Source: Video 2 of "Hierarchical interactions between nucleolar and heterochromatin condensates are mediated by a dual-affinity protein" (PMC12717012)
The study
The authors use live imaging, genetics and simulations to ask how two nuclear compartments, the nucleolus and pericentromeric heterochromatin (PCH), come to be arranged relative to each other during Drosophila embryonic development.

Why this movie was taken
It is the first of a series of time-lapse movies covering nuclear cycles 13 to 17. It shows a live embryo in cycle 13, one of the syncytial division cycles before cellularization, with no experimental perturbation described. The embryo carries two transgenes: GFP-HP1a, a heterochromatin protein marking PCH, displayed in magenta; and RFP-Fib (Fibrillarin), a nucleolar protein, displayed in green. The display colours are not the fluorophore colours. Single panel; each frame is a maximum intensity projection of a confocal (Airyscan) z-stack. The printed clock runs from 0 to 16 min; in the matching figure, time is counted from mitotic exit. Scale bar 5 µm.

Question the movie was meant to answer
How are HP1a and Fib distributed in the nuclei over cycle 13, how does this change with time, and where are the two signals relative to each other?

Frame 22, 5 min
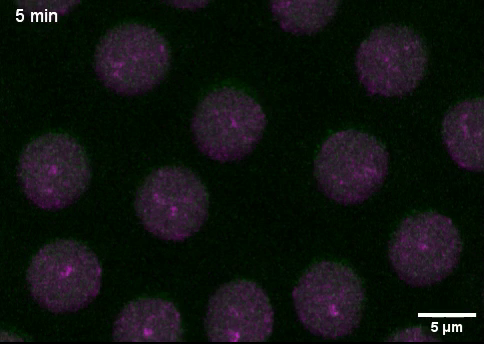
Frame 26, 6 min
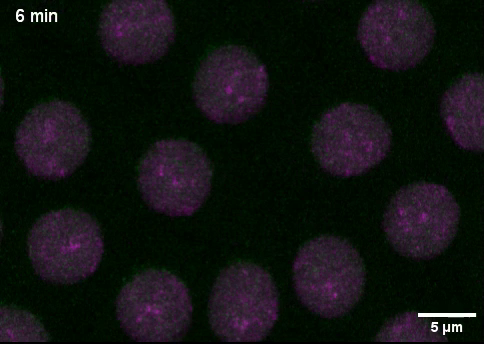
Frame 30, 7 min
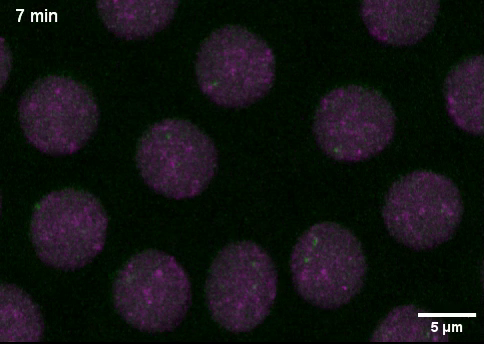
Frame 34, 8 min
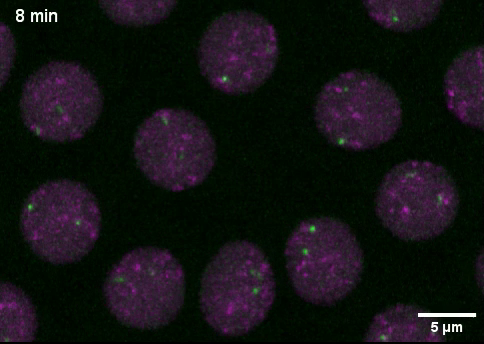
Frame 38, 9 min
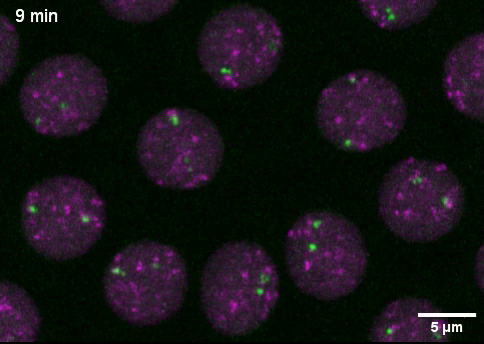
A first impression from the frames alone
HP1a foci loosen at the same time as nucleolar bodies first appear. Seen: HP1a foci become diffuse at 6–7 min without loss of the nuclear HP1a pool, and Fibrillarin first forms bodies at 7 min; HP1a foci then return sharper and more numerous at 8–9 min. Notes explain the loosening by replication and nucleolar onset by transcription separately; the coincidence is not explained. Established: satellite repeats decompact as they replicate in cycle 13. Inference: replication or opening of pericentromeric chromatin could make the embedded rDNA accessible and trigger nucleolar onset, or an unrelated developmental timer could set both. The more numerous foci afterwards suggest that the early clusters were taken apart rather than merely blurred.

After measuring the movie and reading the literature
Heterochromatin spots fade briefly as nucleoli first appear
In one fly embryo's thirteenth nuclear cycle, faint heterochromatin spots briefly fade around the minute the first nucleolar dots appear, but in one embryo's next cycle most nuclei make dots before any clear fading, so one event probably does not trigger the other.

What could not be tested comes first: neither movie carries a replication or rRNA marker, each cycle is one embryo, and images are one minute apart. Cause is therefore inferred throughout.

What is seen. In cycle 13 nuclei hold a few weak HP1a foci from about 3 to 6 minutes. From 6 to 7 minutes their contrast falls in nine of nine tracked nuclei, while total nuclear HP1a rises. Fibrillarin bodies are present in none, five and nine of nine nuclei at 6, 7 and 8 minutes. Edge sharpness excludes defocus as the cause, and masking excludes colour bleed. The dip is modest: absolute focus height fell in only six of nine nuclei, not significantly. The later 'more numerous' foci follow contrast; counts scaled to each nucleus's brightest focus do not keep rising, so breaking up of clusters is not shown.

The proposed trigger, opened pericentromeric chromatin starting the nucleolus, is not supported, though not excluded. In the cycle 14 embryo bodies again appear at 6 to 7 minutes, whereas mean HP1a contrast holds until 7 and then falls in seven of seven nuclei, recovering by 15. Taking a 10% fall as onset, Fibrillarin comes first in four to six of six nuclei and HP1a in none. Taking 5%, order is mixed, with HP1a first in one or two of six. Cycle 13 alone speaks the other way: HP1a falls before or with the bodies in every nucleus where order is defined, and never after. So the order differs between the two cycles, which fits two separate timers better than a trigger, at about 68%. Within cycle 13, depth of the dip does not track Fibrillarin brightness, but nine nuclei make a weak test. HP1a beside the first bodies looked no different from random places at 7 minutes; a local change at the rDNA could still be missed.

The loosening has a likely, already known cause. Published imaging shows a satellite becoming fuzzy as it replicates in cycle 13, then compact and brighter, with Rif1 foci lasting 8 minutes. That paper used no HP1a foci timing against nucleoli; this comparison is what remains new.

The source paper calls HP1a initially diffuse with foci within about 8 minutes, and its figure skips minutes 3 to 7. The review file says heterochromatin foci come first, nucleoli second, nucleating independently. The dip itself is left out. It is a real, small detail in the two embryos filmed, and probably an ordinary result of replication.

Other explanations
A. Loosening or replication opens rDNA and triggers nucleolar onset: about 15%. For: in cycle 13 HP1a falls before or with onset in every nucleus where order is defined (8-9 of 9); a local change at rDNA could escape a nucleus-wide measure. Against: cycle 14, clear (10%) HP1a fall before Fibrillarin in 0/6 nuclei (but 1-2 of 6 at 5%); HP1a near 7 min Fibrillarin peaks no different from random sites (1.42 vs 1.37+/-0.20, 12 peaks; higher than random at 8-10 min).
B. Defocus, bleaching or display artefact: about 4%. Against: edge width, rising mean, masking.
C. Dilution of weak foci by the growing diffuse pool, as contributor: about 15%. For: absolute height falls in only 6/9. Against: median rises just 47 to 49 and contrast recovers.
D. Nucleolar assembly weakens HP1a foci: about 5%. For: cycle 14 order. Against: cycle 13 order is never Fibrillarin first; HP1a recovers while bodies persist.
E. One shared timer with a fixed offset: about 8%. Fits cycle 13; disfavoured by the different order in cycle 14.

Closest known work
Nearest: PMC5963817, 'Rif1 prolongs the embryonic S phase at the Drosophila mid-blastula transition' (opened, passages). Same: satellite 1.686 loosens while replicating in cycle 13, then returns compact and brighter; Rif1 foci last 8 min. Differs: probe is TALE/Rif1/PCNA, not HP1a; no nucleolar marker. Left as new: the HP1a foci dip, and its timing against Fibrillarin.
PMC9245680, Rif1-PP1 hubs (opened, passages): timing of late replication; no nucleolar comparison in passages read.
PMC11217351, H3K9 methylation inheritance (opened, passages): HP1a-GFP cluster number rises then falls in cycle 14; no dip or nucleolar timing in passages read.
PMC12717012 (source; opened): foci within about 8 min, independent nucleation.
Leads not opened (not returned by search): Strom 2017, Falahati 2016, both cited by the source.

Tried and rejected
Defocus, bleaching, colour bleed, fragmentation of clusters, covariation (none, weak), local HP1a at 7 min Fibrillarin sites (no difference). Per-nucleus order was added after review: it narrowed my earlier claim, as the cycle 14 order weakens at a 5% threshold and cycle 13 shows HP1a first or together. A check gave no output, redone as 11; edge widths failed in 22, redone in 28.

